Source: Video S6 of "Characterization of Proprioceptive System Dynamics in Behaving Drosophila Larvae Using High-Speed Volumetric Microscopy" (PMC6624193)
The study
The authors use fast 3D SCAPE light-sheet microscopy to follow the position, shape and calcium signals of body-wall sensory neurons in behaving Drosophila larvae.

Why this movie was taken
It extends the work from forward crawling to exploratory head movements. A second-instar larva (410-Gal4, two copies of 20XUAS-IVS-GCaMP6f, UAS-CD4-tdTomato) moves in a small water-filled, agarose-bounded arena under a coverslip. Dorsal class I neurons (ddaD, ddaE) carry static tdTomato and the calcium sensor GCaMP6f (brighter when calcium rises). The opening layout stacks tdTomato (gray), GCaMP6f (gray) and a merge (magenta, green). A later part shows a single merged view with coloured lines joining cells on each side, probably tracked neuron pairs, and a 0-1 colour bar whose quantity is not stated. Views are depth projections; SCAPE imaging ran at about 10 volumes per second. The clock prints seconds and may restart between parts. The scale bar is probably 100 µm.

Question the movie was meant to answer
How, if at all, does calcium in these neurons relate to body-shape changes during exploratory head movements?

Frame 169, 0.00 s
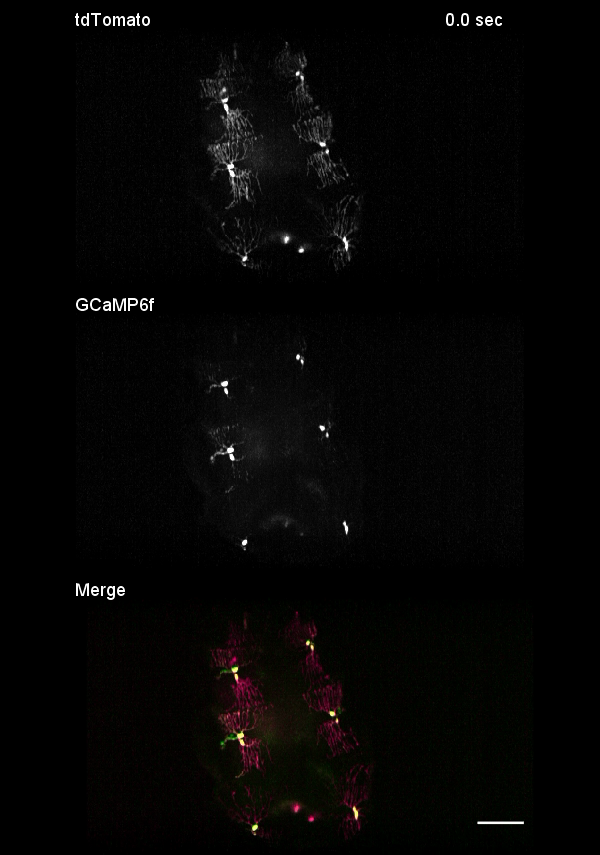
The system is the body-wall proprioceptive array of a Drosophila larva, which reports how each segment is deforming. In every hemisegment two dorsal class I neurons, ddaD and ddaE, spread comb-like dendrites beneath the epidermis and send axons to the ventral nerve cord. Work on forward crawling shows that muscle contraction folds these dendrites and raises their calcium, probably through mechanosensitive channels, signalling that the segment has contracted. The experiment now asks whether that rule holds when the head sweeps and the two sides of a segment can shorten unequally. Static tdTomato shows where each neuron lies and how its arbor is shaped, while GCaMP6f reports calcium.

Neuron clusters flank the midline on both sides, with most arbors open and branches resolved. The trunk leans only slightly, so no strong bend is evident. The narrower end, where clusters are more closely spaced, is probably the head; two midline spots toward the broad end carry tdTomato but little GCaMP6f.

GCaMP6f marks nearly all somata. Two clusters on one side also show signal in dendrites and a lateral process, probably the axon, whereas their opposite partners show mainly somata. This may be higher calcium on that side, but expression or depth could explain it; a single frame sets no baseline.

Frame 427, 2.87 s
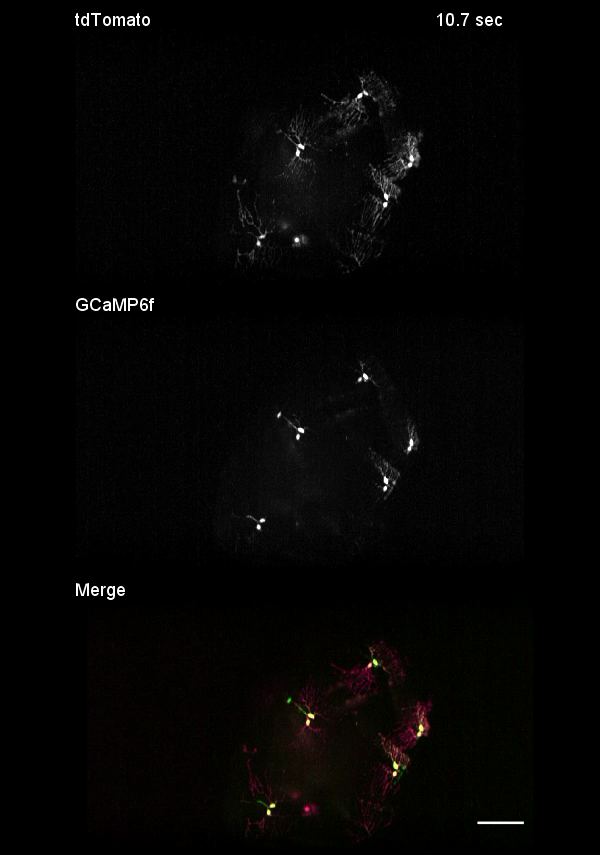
The larva made two head sweeps toward the same side, straightening in between (by 7.1 s on the clock), and calcium rose mainly in neurons on the inside of the bend. There, probably because longitudinal muscles shorten that flank, neighbouring ddaD/ddaE clusters crowd together, their arbors fold, and GCaMP6f appears in dendrites. The dendritic signal present at the start lay on the flank that became the outside, and it was nearly gone by 1.1 s, so it was calcium rather than fixed expression. On the outer flank the clusters then stay widely spaced with open arbors, and GCaMP6f is mostly confined to somata and a lateral process. Folding can pile up fluorescence, but the GCaMP6f gain relative to tdTomato suggests real calcium entry.

Dendritic signal fades in the extended, straight posture, then returns on both flanks at 9.0 s in a nearly straight body with closer-spaced clusters, so local shortening, rather than bending itself, may be the stimulus. As the second sweep deepens, the inside rear-facing arbor, probably ddaE's, dims while the forward-facing one, probably ddaD's, stays bright, so the paired neurons do not respond alike.

The midline spots slide past the neurons, so they are probably internal. The lateral-process signal persists across postures, making it weak evidence for calcium.

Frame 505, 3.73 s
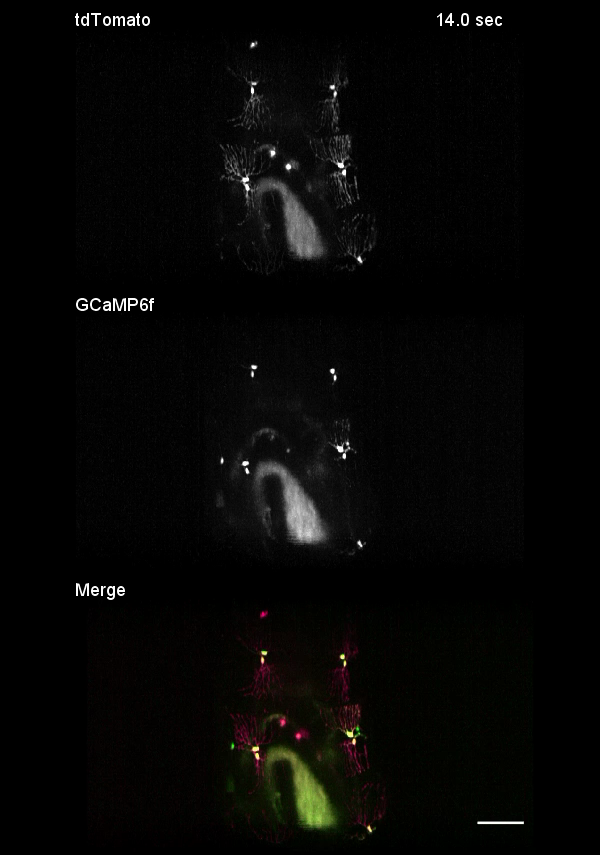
The larva held its head sweep until about 11.7 s, then straightened and extended over the next second or two, so the proprioceptors on the inside flank were stretched back out. The two crowded inside clusters moved from roughly 95 to 165 µm apart, while their outer partners, already spread, changed much less. As its arbor unfolded, the more anterior inside cluster lost its dendritic GCaMP6f, leaving mainly somata by 13.0 s. This fits calcium tracking local shortening, probably because relaxing muscles unload the dendrites.

The cluster behind it weakens that rule: its dendrites still carry GCaMP6f at 14.0 s, although its arbor is open and the body straight. GCaMP6f usually decays within a second, so higher expression or residual local strain is plausible, and part of its earlier inside-bend signal may be baseline.

A looped organ, probably gut, slides forward beneath the neurons; its signal in both channels suggests autofluorescence, not calcium. The midline spots advance too, supporting an internal location.

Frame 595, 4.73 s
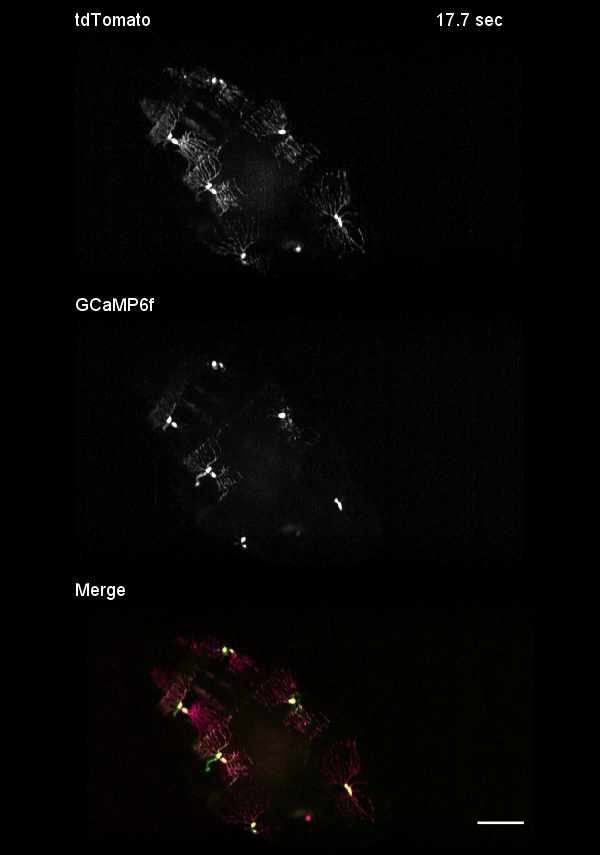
The larva paused straight until about 16 s, then shortened and swept its head to the opposite side, so flanks swapped roles and the neurons reported the new inside. On this flank the two foremost clusters in view closed from about 200 to 135 µm, and both gained dendritic GCaMP6f by 17.7 s after showing mainly somata. Their outer partners lie about 185 µm apart. This swap argues against a fixed expression or depth difference between sides.

The outer second cluster lost its lingering dendritic signal by 15.9 s, making my baseline explanation less likely. It brightened at 16.5–17.1 s as its own flank shortened to about 150 µm, then dimmed as the bend stretched it, its rear-facing arbor last, so it probably followed local shortening rather than the final bend.

In the foremost inside cluster the forward-facing arbor, probably ddaD, carries GCaMP6f, whereas the tdTomato-bright rear arbor, probably ddaE, carries little; crowding alone therefore does not explain the signal. The next inside cluster back shows only somata, so the response is local. The gut and midline spots slid rearward before the flanks shortened, presumably carried by internal pressure or visceral movement.

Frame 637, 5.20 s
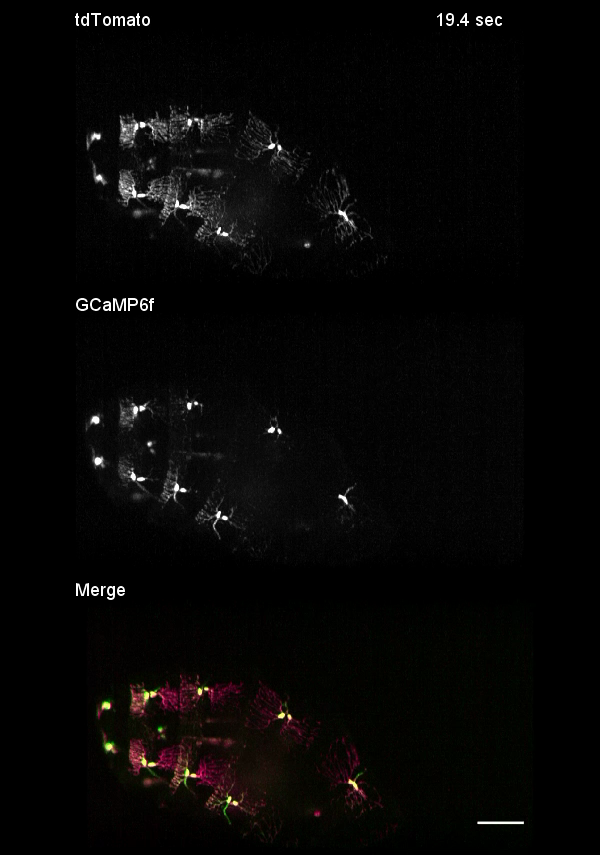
The larva swings its head further to the same side while the rear outer cluster stays nearly fixed, so local shortening along the inner flank is loading its proprioceptors more. The two tracked inside clusters close from about 135 to 100 µm and keep GCaMP6f in their dendrites, while their outer partners stay about 185–190 µm apart and show mainly somata. The rearmost outer cluster is an exception, gaining faint signal in its processes although its arbor remains open.

By 19.2 s another cluster pair emerges ahead. Both new clusters carry GCaMP6f in compact forward-facing arbors, including the outer one, suggesting that shortening here is bilateral, perhaps from head retraction before this end extends or tilts into view. Rear-facing arbors stay mainly tdTomato, supporting different responses of ddaD and ddaE.

Two spots at the tip, bright in both channels by 19.4 s, may be head sensory cells; newly in view, they cannot be read as activation.

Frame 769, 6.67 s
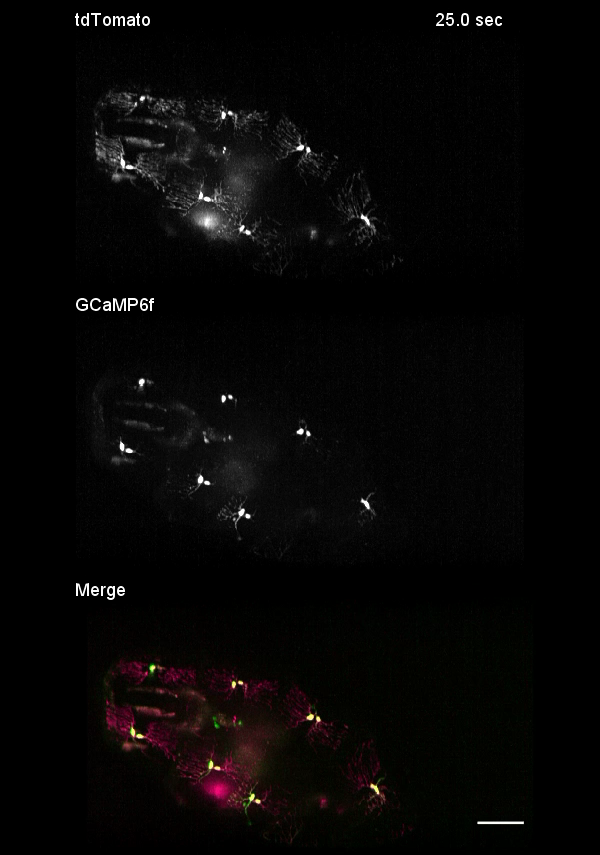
The larva first tightened its front end (20.5–21.3 s), then released and re-extended it, and calcium followed the local shortening. As outer clusters two and three, counting from the pair that emerged at 19.2 s, closed from about 180 to 155 µm, the third gained dendritic GCaMP6f by 21.3 s. It lost this by 22.1 s, once spacing had recovered. Both its arbors lit, so the rear-facing neuron, probably ddaE, can also respond. Compact arbors ahead carried GCaMP6f too, on both sides, probably because the head drew back.

By 25.0 s the first two clusters on each flank had separated from about 80–110 to 185 µm, their arbors opened, and dendritic GCaMP6f faded as the head swung back toward the outer side. Inside clusters two and three stayed about 110 µm apart, and the third kept dendritic signal: relaxation was local, too.

Paired rods joined behind by a U, visible in both channels, are probably the autofluorescent feeding skeleton and pharynx; they lie in the head, well ahead of the segments where the gut loop was seen. Head tilt could alter projected spacing.

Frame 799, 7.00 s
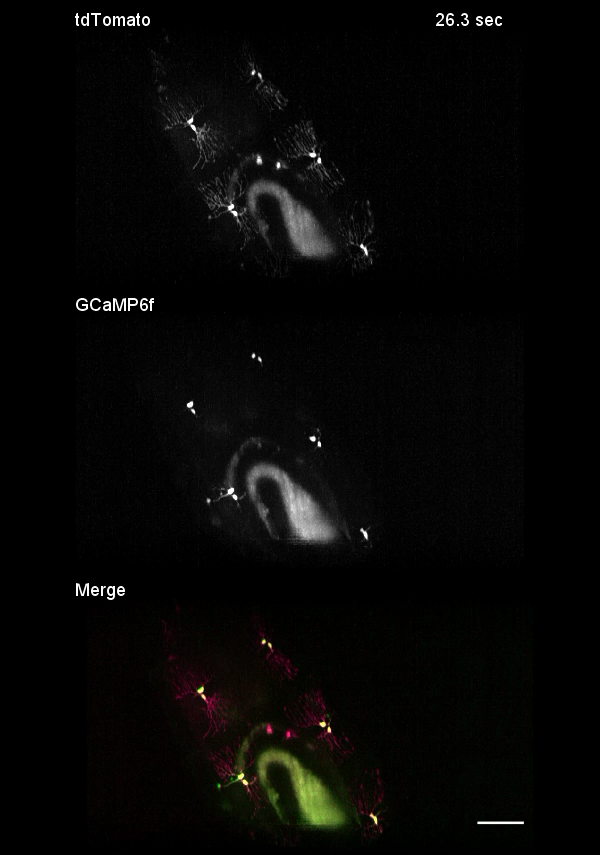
The larva swings its head back into line and extends, so stretch reaches the segment that had stayed short. Inside clusters two and three separate from about 110 to 200 µm, whereas outer two and three go only from about 180 to 220 µm: both flanks lengthen, the formerly compressed one most. Inside cluster three still carries dendritic GCaMP6f while it is being stretched, then loses most of it by 26.3 s, leaving somata and its lateral process. That lag of about a second could be calcium clearance plus sensor decay, so dendritic signal need not mark shortening at that instant. The other clusters in view show mainly somata over open arbors, apart from faint signal in the rearmost outer cluster that fades by 26.3 s, and the front pair leaves the field.

From 25.9 s a large loop, bright in both channels, slides forward past the body wall behind the midline spots, probably gut driven by internal pressure. The feeding-skeleton rods are visible at the same time, which confirms that these are separate organs.

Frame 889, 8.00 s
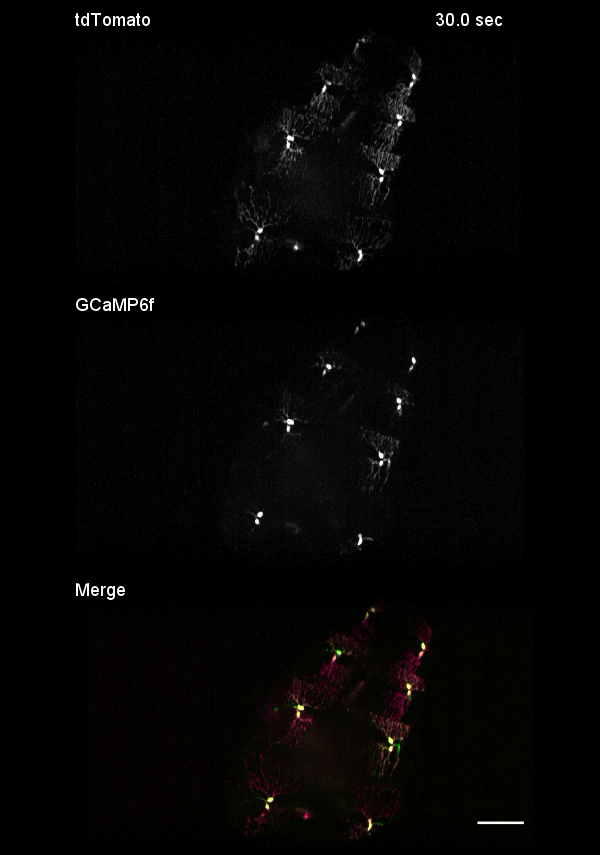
The larva swings its head through midline toward the opposite flank while pulling the front segments back, so proprioceptors on both sides are loaded in turn. The flank inside the earlier bend shortens first: its clusters two and three close from about 200 to 135 µm by 28.8 s, and cluster three gains GCaMP6f in its forward-facing dendrites, probably ddaD's. The opposite pair then closes from about 220 µm to 145 at 29.4 s and 120 at 30.0 s, and its third cluster lights in both arbors, probably ddaE as well as ddaD.

Bilateral dendritic calcium at 29.4 s again favours local shortening over bend direction. The signal persists most strongly on the new inside flank and weakens on the new outside. The fourth clusters, with open arbors, show mainly somata. Yet the crowded front pair on the inside shows little dendritic GCaMP6f, so spacing alone does not predict response.

The gut and midline spots slid rearward before most of the shortening, perhaps pulled by visceral muscle or pushed by shifting body fluid.

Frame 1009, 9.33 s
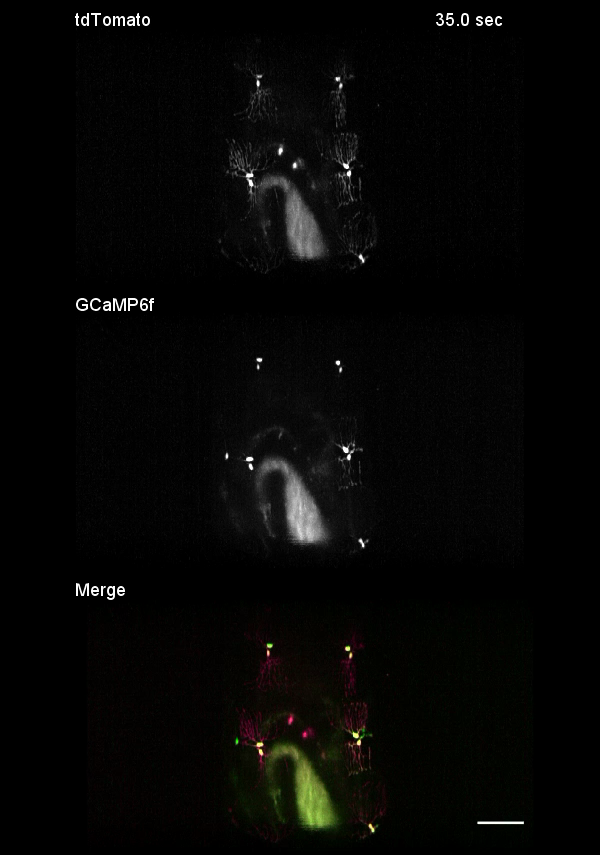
The larva deepened its head sweep, then straightened, so the two flanks were unloaded at different times. Inside clusters two and three closed from about 125 to 95 µm by 31.7 s, and the second, which showed little dendritic calcium at 30.0 s, gained GCaMP6f in its forward-facing arbor; that silence may have meant too little local strain. Outer two and three spread from about 135 to 180 µm and were reduced mainly to somata by 32.5 s.

The inside pair then released, slowly to 145 µm at 34.2 s and quickly to 190 µm at 35.0 s. Cluster two lost its dendritic signal by 33.4 s, but cluster three still carries it over an open arbor in a straight body, consistent with the earlier lag. The outer fourth's faint dendritic signal at 30.9–33.4 s is less easily explained; shortening behind it lies out of view.

Midline spots, then gut, slid forward during re-extension, probably carried by internal pressure.

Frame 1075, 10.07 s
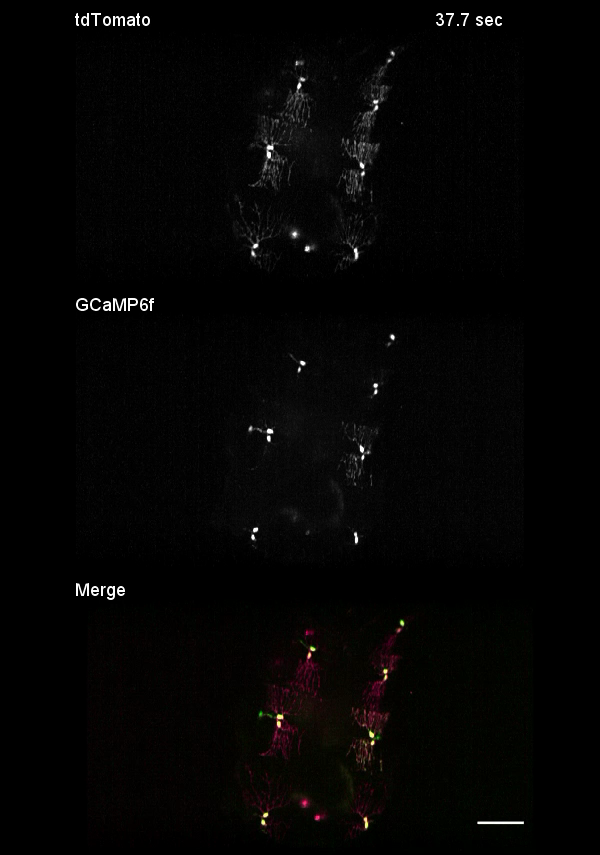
The larva held its extended posture until about 36.7 s, then shortened its front segments and swept its head back to the flank that had been inside before. The third cluster on that flank lost its leftover dendritic GCaMP6f by about 36 s, within roughly a second of full stretch, which supports the clearance lag over a fixed baseline. As clusters two and three closed from about 200 µm to 165 at 37.3 s and 145 at 37.7 s, it lit again in both arbors.

The outer pair also closed, from about 200 to 160 µm, yet its third cluster shows mainly somata. The difference may lie behind it: spacing to cluster four narrows to about 180 µm on the inside but stays near 215 outside, so probably only the inside cluster is squeezed from both directions. The inside second cluster, crowded by the one ahead, remains mainly tdTomato, so spacing still underpredicts who responds.

The gut and midline spots withdrew from 35.5 s while the neuron array held its spacing, so visceral movement again preceded body-wall shortening.

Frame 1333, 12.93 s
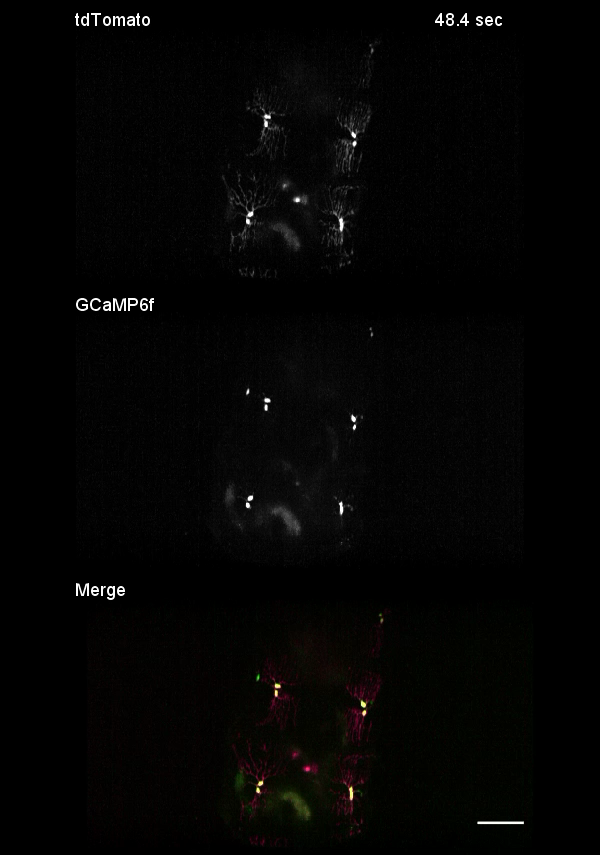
The larva curled its head far to one flank, then slowly re-extended, taking its proprioceptors from strong compression back to rest. By 39.4 s both flanks had shortened: clusters two and three were about 70 µm apart inside and 100 µm outside, and GCaMP6f appeared in dendrites on both sides, more weakly outside. Deepening the curl stretched the outer pair to about 160 µm by 41.3 s and removed most of its dendritic signal, while the crowded inside clusters kept theirs, although curling also overlaps arbors in projection.

After straightening, the inside pair lengthened gradually, from 140 µm at 43.2 s to 190–200 µm at 48.4 s, and cluster three's forward-arbor signal faded in parallel. This is too slow for clearance alone, so residual shortening probably sustained it. Transient signal behind the outer fourth cluster at 43.2 s may reflect unseen rear shortening.

The lateral process beside the outer third cluster ends in a bright spot that changed little from 43 to 48 s, so it did not follow this decline in dendritic calcium.

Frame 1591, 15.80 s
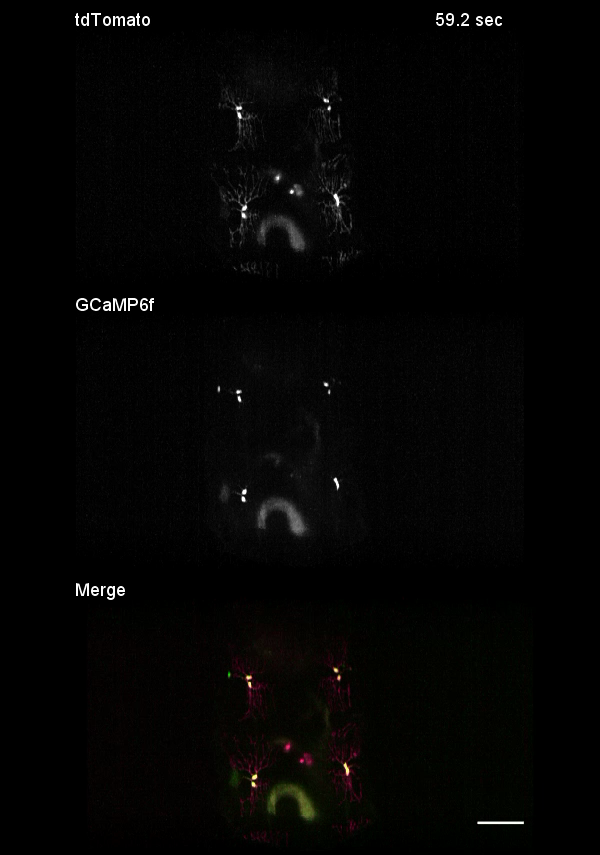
The larva rested, so the proprioceptors settled to a quiet baseline after one last small unloading. The head, still leaning slightly, drifted back into line, and the second clusters left view as the front end extended, so clusters three and four are the pairs that can be followed. On the flank inside that lean they separated from about 190 to 210 µm by 52.1 s, while the opposite pair stayed near 215 µm. Faint GCaMP6f in processes behind the fourth cluster on the lengthening flank faded by 53.8 s, consistent with residual shortening relaxing.

In the sampled frames from then to 59.2 s, spacing stayed about 210 µm on both flanks, arbors remained open, and dendrites carried almost no GCaMP6f. Bright somata therefore need not signal stretch or contraction; they probably reflect resting indicator abundance.

The midline spots kept nearly constant register with the neurons, and the gut loop slowly came more fully into view, without the large slides that accompanied head movements.

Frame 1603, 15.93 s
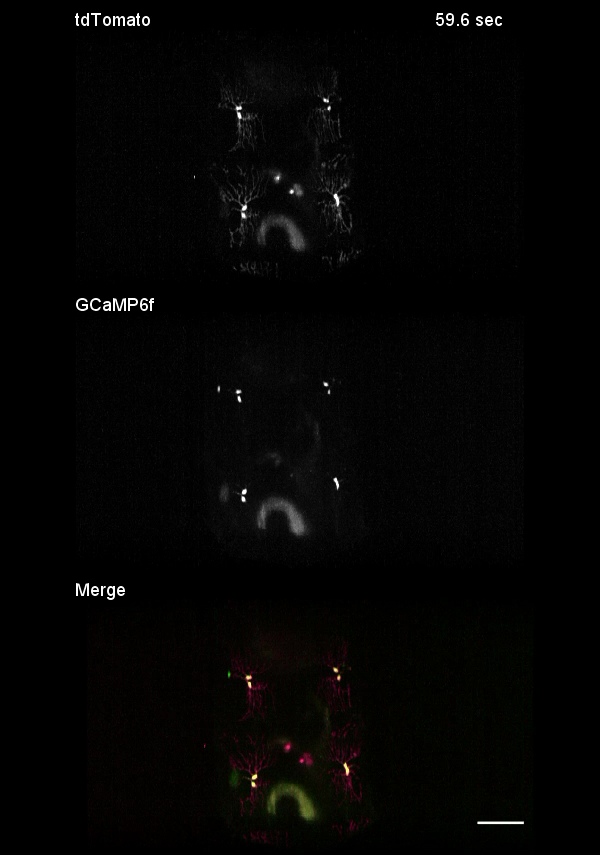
The larva is still resting, and its proprioceptors stay at their quiet baseline. Over these 0.4 s the third and fourth clusters on both flanks hold their spacing of about 210 µm, their arbors remain open, and GCaMP6f stays largely confined to the somata. The midline spots and gut loop also keep their positions, so neither the body wall nor the viscera moved measurably. With no shortening there is no dendritic calcium. That fits the local-shortening rule, but such a brief rest cannot test it further.

One steady feature refines my reading of the lateral process. Beside one third cluster it ends in a compact spot with strong GCaMP6f but very little tdTomato. Because this spot persists unchanged at rest, it is more likely the process seen end-on as it turns inward, a local difference in reporter abundance, or perhaps a separate cell, than a calcium response.

